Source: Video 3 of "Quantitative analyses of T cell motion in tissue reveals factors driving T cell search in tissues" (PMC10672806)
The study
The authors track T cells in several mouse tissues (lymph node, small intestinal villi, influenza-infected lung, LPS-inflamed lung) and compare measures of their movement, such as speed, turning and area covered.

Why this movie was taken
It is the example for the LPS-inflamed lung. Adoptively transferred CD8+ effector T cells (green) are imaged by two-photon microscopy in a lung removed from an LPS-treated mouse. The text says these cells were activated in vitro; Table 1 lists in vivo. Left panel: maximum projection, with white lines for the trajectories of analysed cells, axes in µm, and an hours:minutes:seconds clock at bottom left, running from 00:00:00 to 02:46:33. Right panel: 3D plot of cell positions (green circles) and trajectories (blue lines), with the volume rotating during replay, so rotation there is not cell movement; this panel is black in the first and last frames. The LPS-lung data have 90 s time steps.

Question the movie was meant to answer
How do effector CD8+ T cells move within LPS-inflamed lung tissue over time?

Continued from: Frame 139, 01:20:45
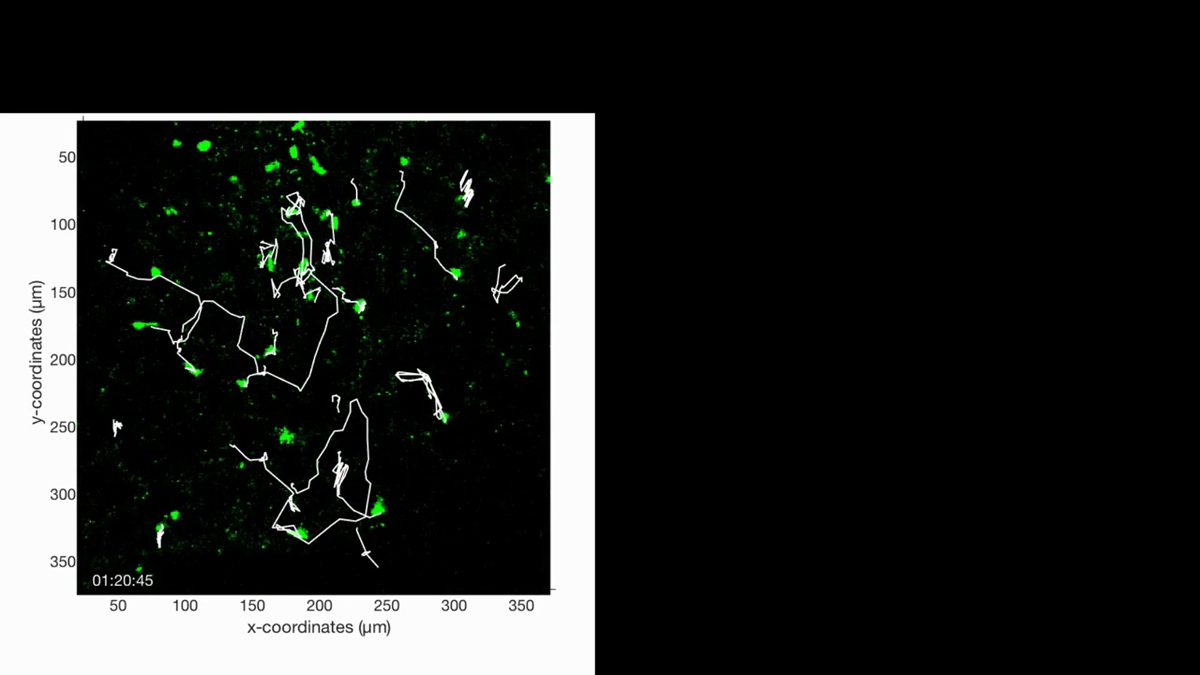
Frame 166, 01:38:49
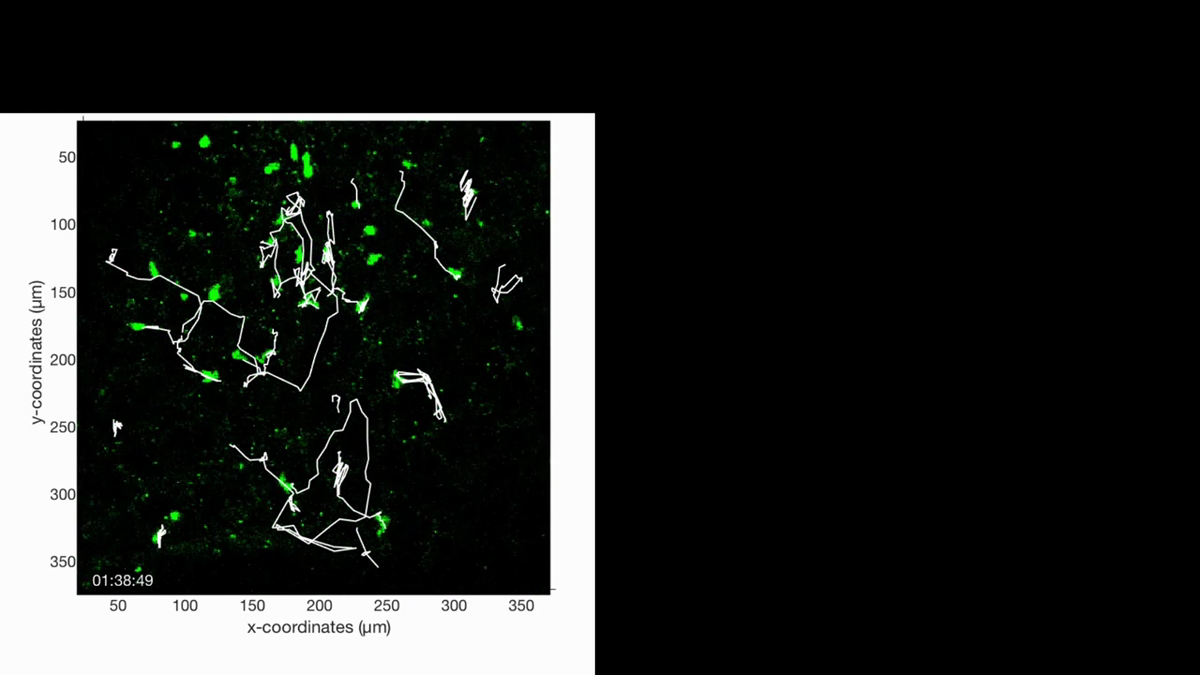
The T cells keep reusing routes, yet some also leave sites where cells gather and spread into other tissue. The cell on the bent path pauses at its lower end, then turns back around the same corner for roughly 50 µm, reaching its far end again. So regular a round trip favours a physical passage, although the septa remain unlabelled.

Arrest proves reversible as well. The fastest cell's former partner, almost still for about an hour, stretches and by 01:34:19 has left its site and come up roughly 15-20 µm against the mid-field cell that had held out a long process. The two overlap briefly; one then crawls about 20 µm away while the other stays. Which one left is unclear, but the partner was paused rather than dead or permanently anchored.

An untracked cell leaves the crowded upper cluster and crawls about 45 µm away in 9 minutes. Lower down, an irregular cell holds its place for at least 12 minutes, elongates, and moves some 35 µm onto another cell's track in 6 minutes, probably after establishing a stable front.

One lower cell covers about 25 µm in 90 s, the fastest burst noted so far, then fades and disappears, probably out of the imaged depth.

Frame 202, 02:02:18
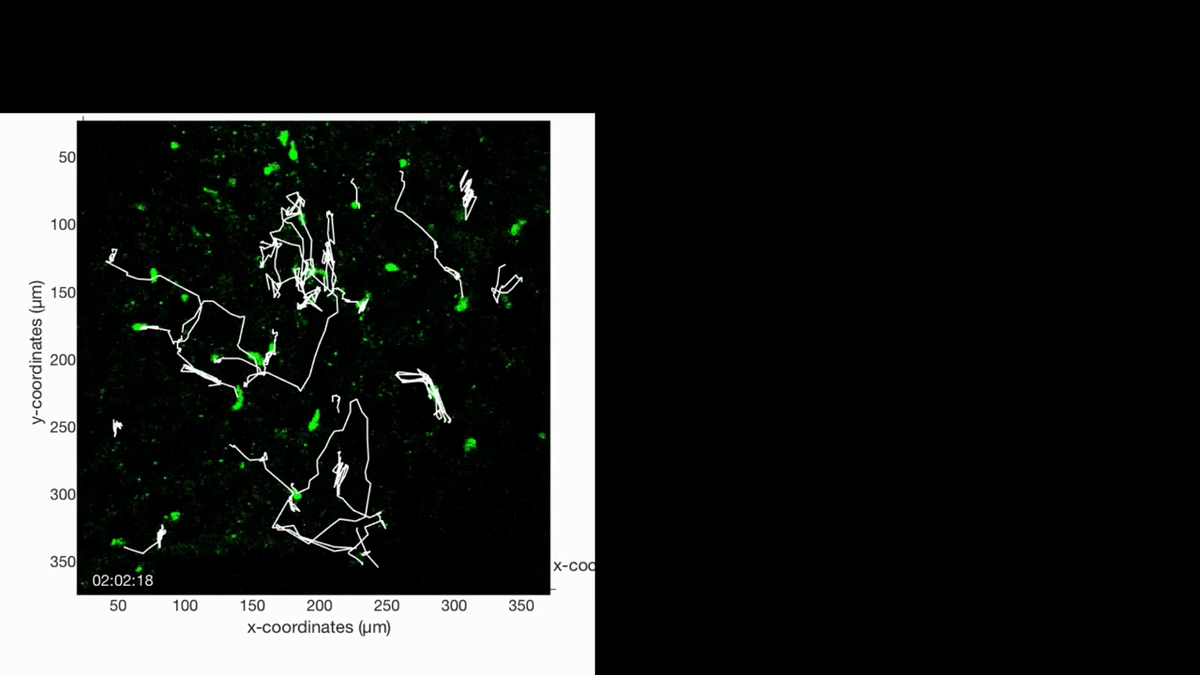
The T cells continue to break out of pauses and extend routes they had been repeating. The cell in the lower-left tissue, which had only jittered on a tiny track, crawls about 30 µm away in the last few minutes, while its close neighbour stays put. A crawler toward the right also resumes: after some 20 minutes confined to about 12 µm, during which it steps back along its own path and returns, it narrows and advances more than 20 µm. Because neighbours restart separately, the trigger is probably internal repolarisation or a very local cue.

An untracked cell runs some 65 µm in 10 minutes, first close beside the fastest cell's old long run, then straight on where that track turned sharply. This suggests a shared passage with a branch, though the two may differ in depth.

The cell on the bent path rounds its corner, dwells about 8 minutes at the lower end and starts back. Another cell reverses, then advances some 50 µm in 7 minutes past its former limit, so repeated shuttling need not mark a dead end.

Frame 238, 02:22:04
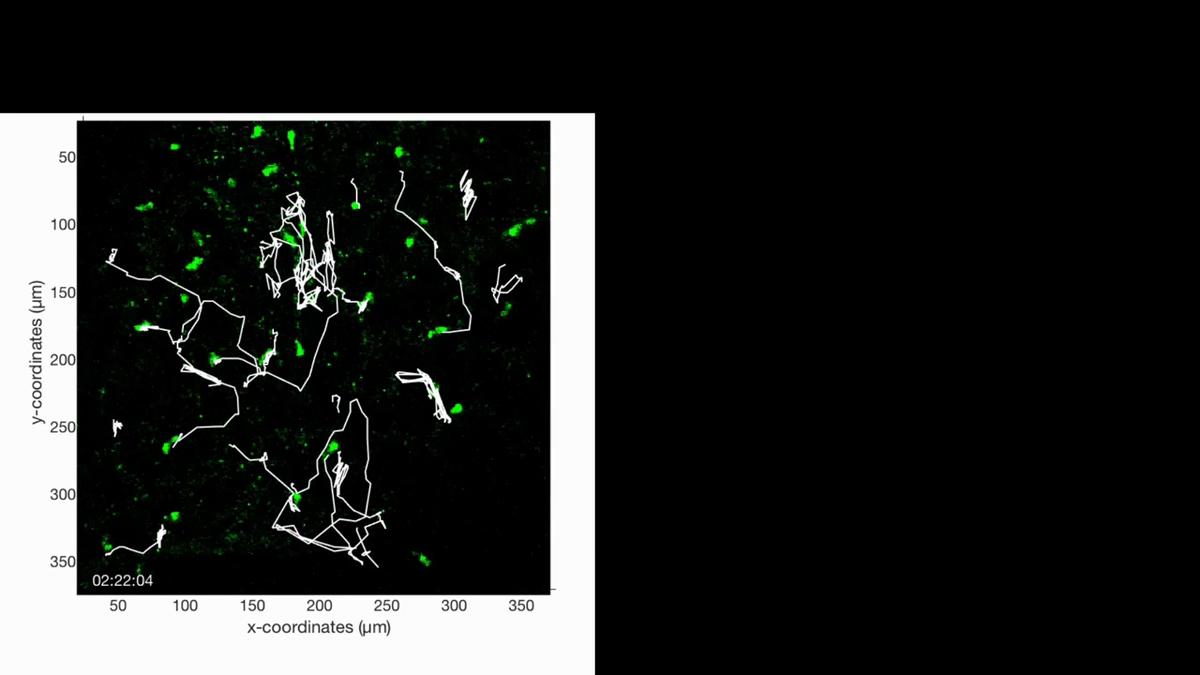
The T cells now travel far along routes others have used, pausing where paths turn or branch. An untracked cell leaves the crowded spot where the fastest cell had met its rounded neighbour and follows the fastest cell's old run in the same direction for about 25 µm. It stalls some 6 minutes at that track's sharp turn, as if held where the earlier cell had also changed heading, then makes the same turn and advances about 20 µm beside the old path rather than on it. Such a pause probably reflects repolarisation at a bend or branch, though a local adhesive or chemokine cue could also hold it.

The untracked cell that had run straight on there meets a tracked cell in the lower tissue. Soon afterwards, one cell heads up about 50 µm and another leaves down and sideways about 60 µm. Passing is likely, but overlap leaves identities uncertain; either way, contact did not arrest both.

The cell that had overrun its former limit bends into new tissue for about 60 µm, slower than its last run, strengthening the view that repeated shuttling can be temporary. The crawler toward the right turns about 90°, then nearly stalls for roughly 10 minutes.

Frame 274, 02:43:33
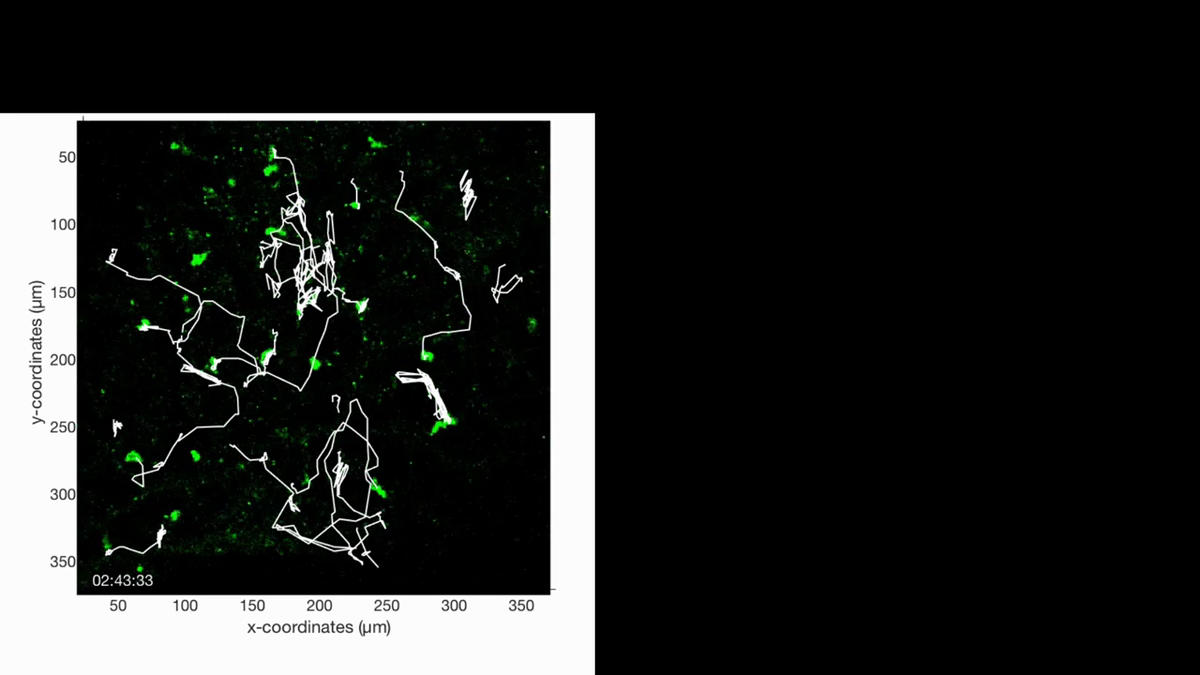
The T cells reuse routes without being bound to them, and a route can carry one cell while another waits on it. The cell on the bent path reaches its far end, then rounds the corner again. An untracked cell runs beside it, up and then about 50 µm down, until the two lie together at the lower end. This strengthens the case for a shared passage, or perhaps two adjacent ones.

A lower tracked cell turns across the inside of a loop marked by earlier tracks, pauses about 6 minutes near its far arm, then stretches and descends. That shortcut suggests connected spaces rather than one fixed channel, though depth is flattened here.

The untracked cell that took the fastest cell's old path round its turn now joins that path, rounds up and stays at least 17 minutes. Since others cross similar tissue freely, this is probably a cell-intrinsic or very local arrest. Meanwhile a tracked cell leaves the upper crowd for about 30 µm before turning sharply, and the cell that had bent into new tissue slows and doubles back.

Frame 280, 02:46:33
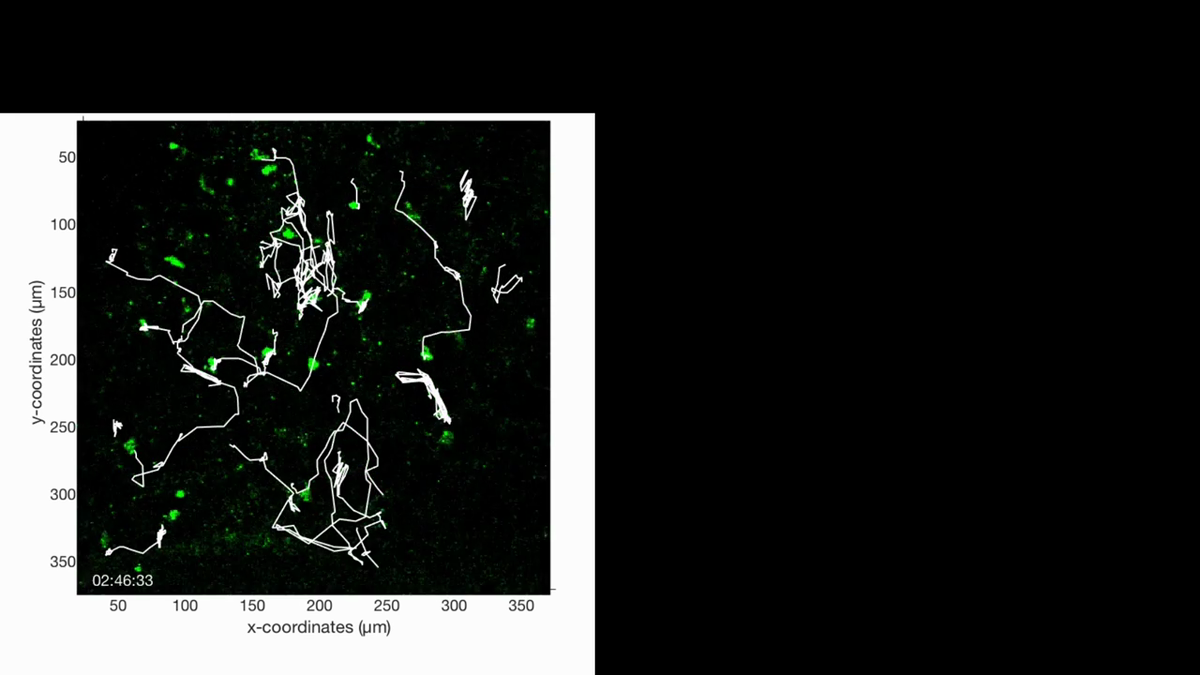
The T cells end the recording as they have behaved throughout, with neighbours crawling, turning or stalled at the same time. An untracked cell left of the crowded tissue bends, then stretches into a roughly 15 µm body and advances about 18 µm in 3 minutes, probably as one front becomes dominant. Another runs about 30 µm toward a nearly still neighbour, while an elongated cell among the crowded tracks moves about 12 µm, then rounds up and stops.

The pair on the bent path separates within 90 s, so that meeting was also transient. Only one dim body then remains, just beyond the path's lower end; I cannot tell which cell it is, but the route may continue. The cell descending from the loop also disappears, probably by leaving the imaged depth.

The rounded cell on the fastest cell's old path has now stayed at least 20 minutes. The movie supports intermittent, largely individual search along reused routes; physical guidance by lung structures remains an inference.

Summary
LPS inflames the lung without supplying antigen, so these effector CD8+ T cells are probably searching rather than engaging targets. At 00:00:00 they lie scattered, some compact and some elongated. By 00:08:32 some crawl at about 6 µm/min while neighbours stay put, and single cells switch between running and stalling. From about 00:23:30 to 00:31:00 the fastest cell rests against a rounded neighbour, then leaves; by 00:47:13 it has run about 70 µm into new tissue, stopping before 00:58:52. Other cells reverse over old routes, one around the same corner for most of the movie. Local phases end: a cell shuttling for nearly an hour breaks out by 01:20:45, the rounded neighbour leaves its site by 01:34:19 after about an hour almost still, and a jittering cell leaves by 02:02:18. At 02:46:33 cells still crawl, turn or stall independently. Known amoeboid crawling, with actin extending the front and myosin contracting the rear, would explain the stretching and rounding, but neither is labelled.

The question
Effector T cells move intermittently and largely individually: runs, often at 6–9 µm/min, alternate with stalls lasting minutes to about an hour, and local back-and-forth alternates with longer exploration. Slow steps dominate: linking nearest positions, about three-fifths of 90 s steps are below 2 µm/min and under a tenth exceed 6. The frames at 00:26:30 and 00:47:13 show short shuttles beside long runs; 02:02:18 and 02:46:33 show some cells near their starts and others spread widely along overlapping tracks. Neighbours head in different directions, so no shared gradient is apparent; in this lung model, blocking Gαi signalling lowers speed but not straightness, whereas blocking ROCK lowers both (PMC5647329). The movie answers partly. It describes movement well, but flattens depth, loses cells, leaves lung structures unlabelled and has no uninflamed control. It cannot show what guides the cells or what LPS changes.

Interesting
1. Different cells reuse routes, including the bent path (00:47:13 to 02:43:33) and the fastest cell's old run, which another cell later follows in the same direction round the same turn (02:22:04). In the same model, T cells crossing a volume at different times took similar paths, and tracks aligned slightly but significantly with labelled vessels (PMC5647329), so vessels are a likely guide. Reuse here is moderately certain, its cause is not. Label vessels and matrix in this field, and compare overlap with randomised tracks in three dimensions.

2. Shuttling can last nearly an hour, then end in relocation. This could mean local search followed by a polarity switch. Tissue drift does not explain it: background specks shift 1 µm or less per step except in three early recording gaps, and two shuttlers do not move in step. The escape is clear, but the shuttler overlaps a larger cell just before it, so which of the two relocated is uncertain. Mark cells in different colours, then image actin and myosin reporters, with and without Rho-kinase inhibition.

3. Some cells stall for 20 minutes or more while others cross nearby tissue, including the rounded cell on the fastest cell's old run at 02:46:33. Since another cell resumed after about an hour, a long stall need not mean death. Local adhesion or an intrinsic pause could explain this; I am unsure which. Image calcium and viability reporters, label myeloid cells, and block LFA-1 or chemokine receptors.

